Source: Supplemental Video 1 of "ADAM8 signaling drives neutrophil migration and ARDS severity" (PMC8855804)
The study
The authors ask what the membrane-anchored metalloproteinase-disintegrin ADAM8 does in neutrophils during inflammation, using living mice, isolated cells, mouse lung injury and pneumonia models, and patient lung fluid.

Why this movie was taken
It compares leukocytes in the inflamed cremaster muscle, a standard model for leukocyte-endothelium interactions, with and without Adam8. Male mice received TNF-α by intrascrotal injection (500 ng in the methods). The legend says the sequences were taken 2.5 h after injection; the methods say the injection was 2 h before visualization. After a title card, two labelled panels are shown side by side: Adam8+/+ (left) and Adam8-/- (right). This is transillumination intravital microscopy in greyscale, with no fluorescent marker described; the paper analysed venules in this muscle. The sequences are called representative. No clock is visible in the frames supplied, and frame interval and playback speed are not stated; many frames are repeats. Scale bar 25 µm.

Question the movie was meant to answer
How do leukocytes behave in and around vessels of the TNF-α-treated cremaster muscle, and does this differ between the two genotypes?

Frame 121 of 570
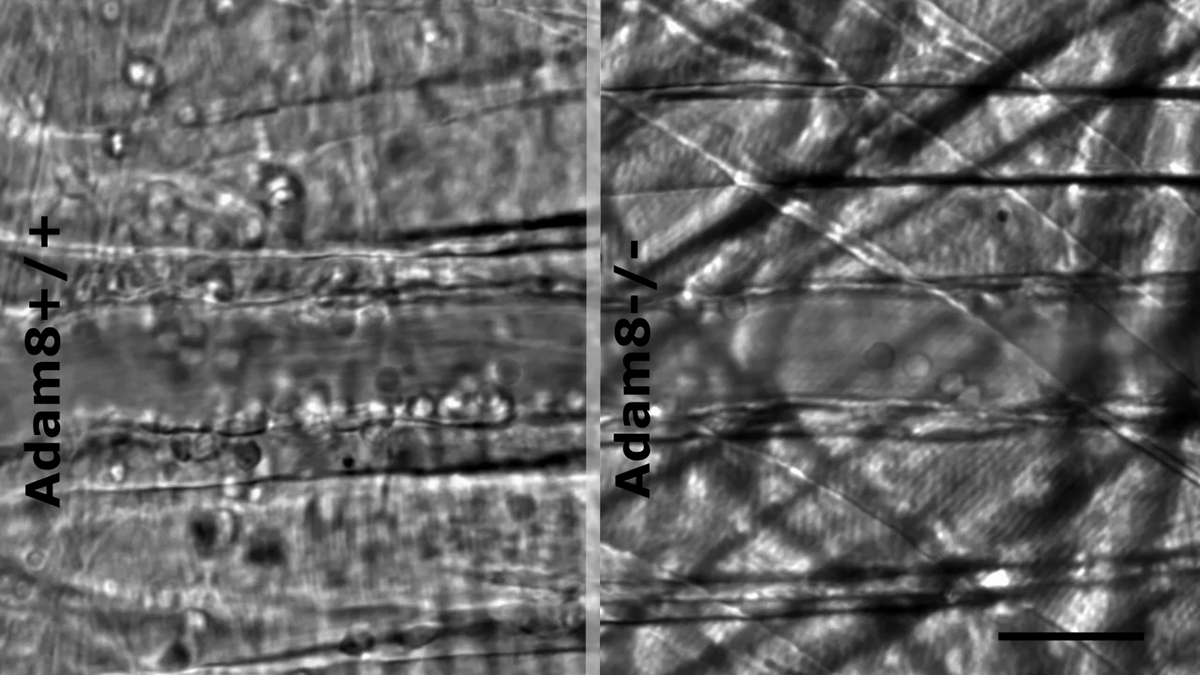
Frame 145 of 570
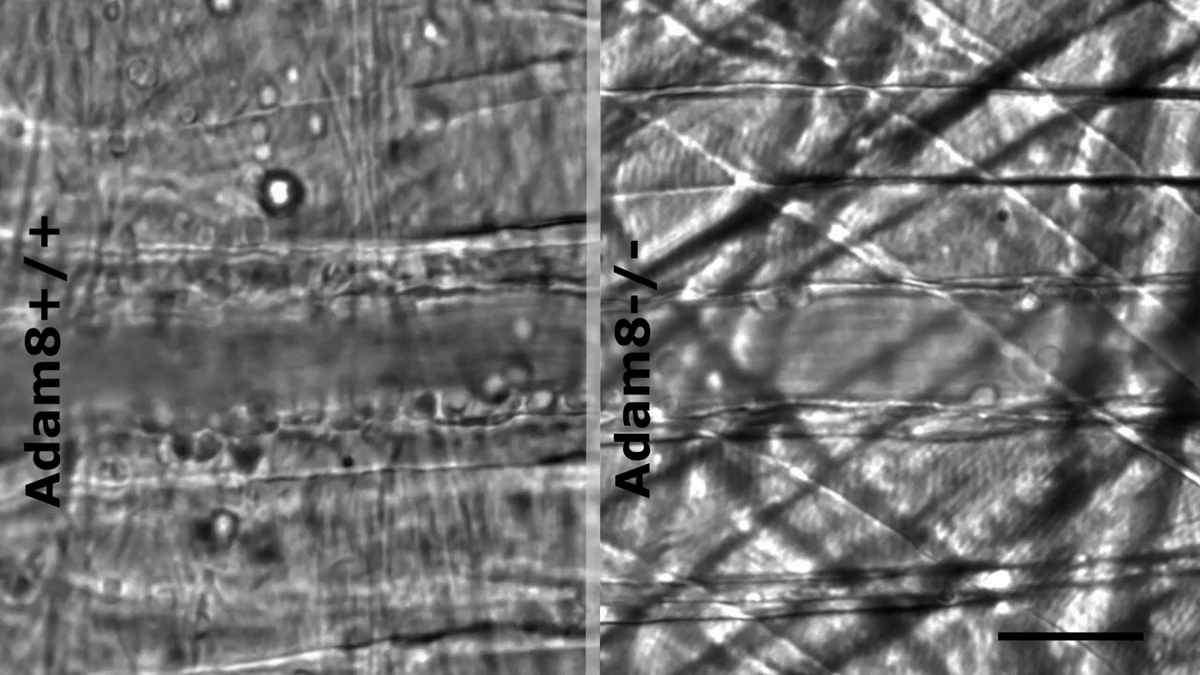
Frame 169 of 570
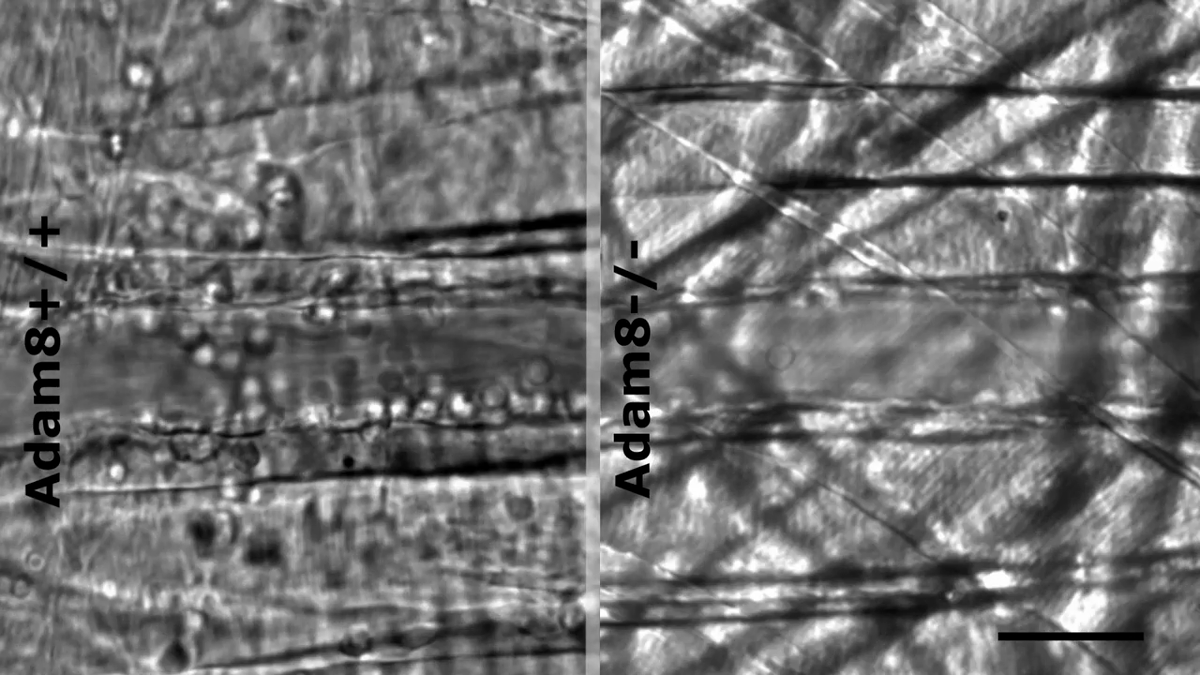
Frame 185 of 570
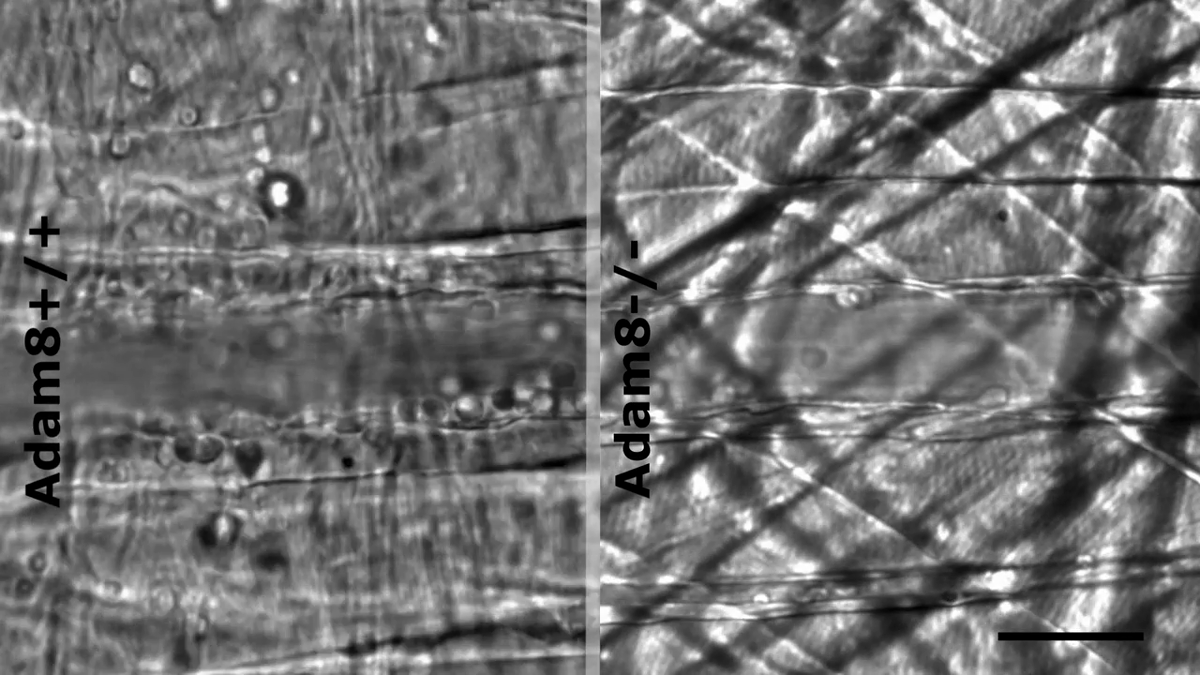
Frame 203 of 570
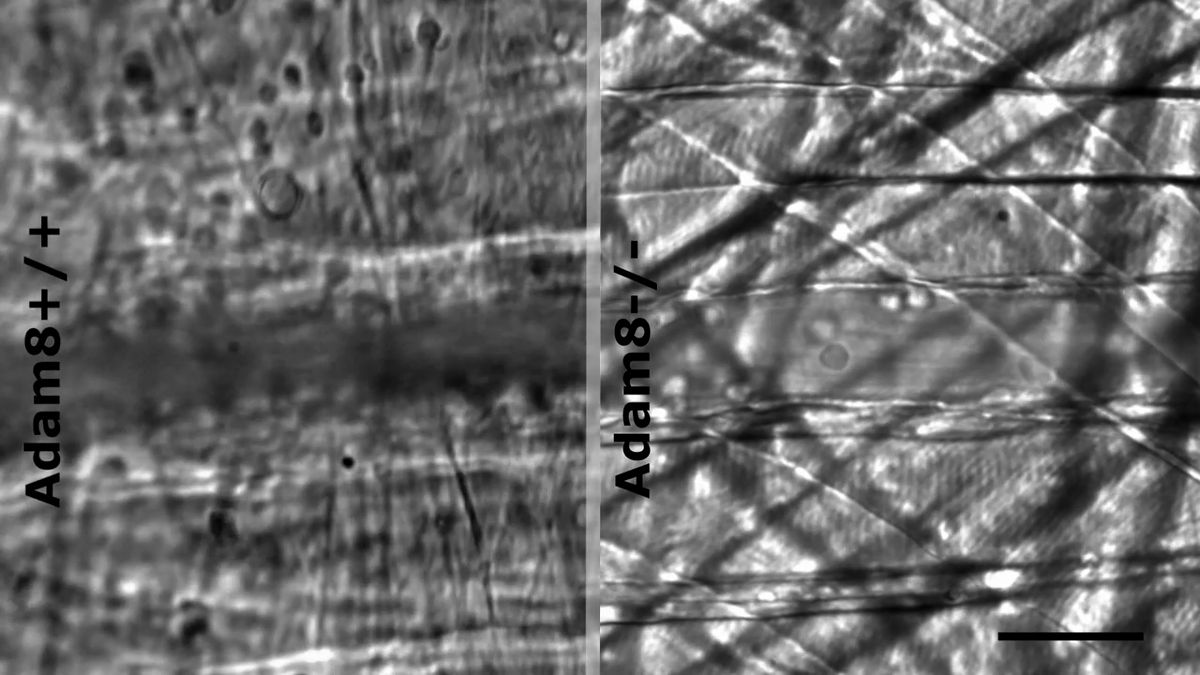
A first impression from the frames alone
Leukocytes bind and roll in both venules, but only the Adam8+/+ venule holds a dense arrested population. Frames: the Adam8+/+ venule is lined by many cells that keep their order and spacing, while the Adam8-/- venule carries a few bound cells, nearly all moving the same way. Established knowledge: selectins support rolling and activated β2 integrins secure arrest. Inference: the step that seems weak without ADAM8 is conversion of rolling into lasting arrest, rather than first capture. ADAM8 could act through cleavage of adhesion receptors, through its disintegrin domain, or from the endothelium if the knockout is global. One vessel per genotype, unknown flow and unknown leukocyte counts leave other causes open.

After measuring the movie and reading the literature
White blood cells roll faster without ADAM8
In the one vessel shown for each genotype, white blood cells creep along and crowd the wall in the normal mouse but move faster from image to image in the mouse lacking ADAM8, which matches the faster rolling and weaker adhesion that the paper already plots; lasting arrest could not be counted.

The claim that needs most care comes first: a stopped population present in the Adam8+/+ vessel and absent from Adam8-/- could not be measured. Counting stationary spots fails its control, because fixed tissue texture gives more hits than the lumen. After background subtraction there is no excess in Adam8+/+ (25 against 32 segments), though that step also removes long-arrested cells. By eye, 2 sites in Adam8+/+ look occupied for most of the movie, across focus sweeps that prevent proof of identity. Many neighbours creep downstream, and some let go. In Adam8-/- one cell crept for about 48 images and then left; none that I followed stayed put.

What is seen is a difference in motion and crowding. Leukocytes in an inflamed venule are caught, roll slowly, and then stop. In 1 vessel per genotype, forward segments had medians of 1.5 pixels per image in Adam8+/+ (n=70) and 3.64 in Adam8-/- (n=55). A method without tracking gave a smaller gap, about 2.75 against 4. Injected test spots were found in 29 of 32 trials, with some speed bias. Moving spots were about 1.7 times denser in Adam8+/+. Against this, tracking without background subtraction gave nearly equal medians, 1.63 and 1.88, and one of six Adam8-/- windows was slow (1.94). Segments are not independent cells, and the frame interval is unknown and may differ between panels, so this clip alone cannot establish a genotype effect.

The paper does that with more animals. It cites this movie and reports impaired adhesion and faster rolling. Its venules, 19 from 5 mice and 22 from 6, do not differ significantly in diameter, velocity, shear or leukocyte count. The adhesion and rolling result is therefore not new. I found no per-cell measure of conversion from rolling to arrest in what I read, and the clip cannot supply it: the methods require 30 s stationary, and elapsed time is unknown.

The cause is untested here. Since movers already differ in speed, a defect confined to final arrest is less likely than one that includes slow rolling. Weaker beta2-integrin engagement would fit: the nearest other paper opened links faster slow-rolling and reduced adhesion to that route after MRP8/14-TLR4 blockade, the adhesion loss needing pertussis toxin. PSGL-1 cleavage predicts stronger attachment without ADAM8, a poor fit. Myo1f, the authors' partner, is known for later squeezing.

Verdict: a published result, partly visible in one vessel pair; the arrest claim is unproven.

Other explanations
These are not mutually exclusive. 1) This pair differs by vessel, local flow or frame interval. For: 1 vessel each, interval unstated and possibly unequal; either alone could give a 1.5-2.4-fold gap. Against: group rheology does not differ. About 25% as main cause in the clip, 10% for the paper-wide effect.
2) Visibility. For: raw median gap nearly vanishes (1.63 versus 1.88) and focus sweeps differ between panels. Against: tracker-free correlation and injected spots agree with faster Adam8-/- motion. About 15% for speed; about 50% for the apparent arrest contrast.
3) Weaker integrin engagement, perhaps through ADAM8-Myo1f. Fits; not tested in venules. About 30%.
4) Altered PSGL-1/L-selectin shedding. More selectin ligand would be expected to slow rolling, by inference. About 10%.
5) Endothelial ADAM8. No chimera found in the passages read. About 10%.

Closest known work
PMC8855804 (source, opened): same mice, tissue and stimulus; reduced adhesion and faster rolling across mice. Nothing of substance is left as new; only per-cell conversion to arrest is unreported in what I read, and this clip cannot measure it. PMC4411303 (nearest other paper opened): blocking MRP8/14-TLR4 raises rolling velocity on E-selectin/ICAM-1 and, only with pertussis toxin, lowers TNF-cremaster adhesion (1016 to 427 cells/mm2); similar phenotype, different gene, integrin mechanism tested there. PMC9995898 (opened): review; ADAM8 cleaves PSGL-1 and zebrafish lacking it show strong leukocyte attachment, the opposite direction. PMC6250837 (opened): review; Myo1f loss impairs neutrophil 3D migration and nuclear squeezing, a later step. PMC8417109, PMC5098908, PMC6699825: search abstracts only; other regulators of slow rolling or arrest.

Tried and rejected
Automatic stationary counts: failed tissue control and show no Adam8+/+ excess after subtraction (25 versus 32 segments). Raw tracking: little median speed gap, 1.63 versus 1.88; reported as contrary, likely diluted by fixed fibres. An earlier run subtracted background only in Adam8-/-, so its comparison was uneven and is not used. Absolute speed: interval unstated. Absolute density: cells look about 4-5 um under the 145-px, 25-um bar, so the scale is doubtful (rough eye estimate). A check failed at registration; a check returned nothing; both replaced.

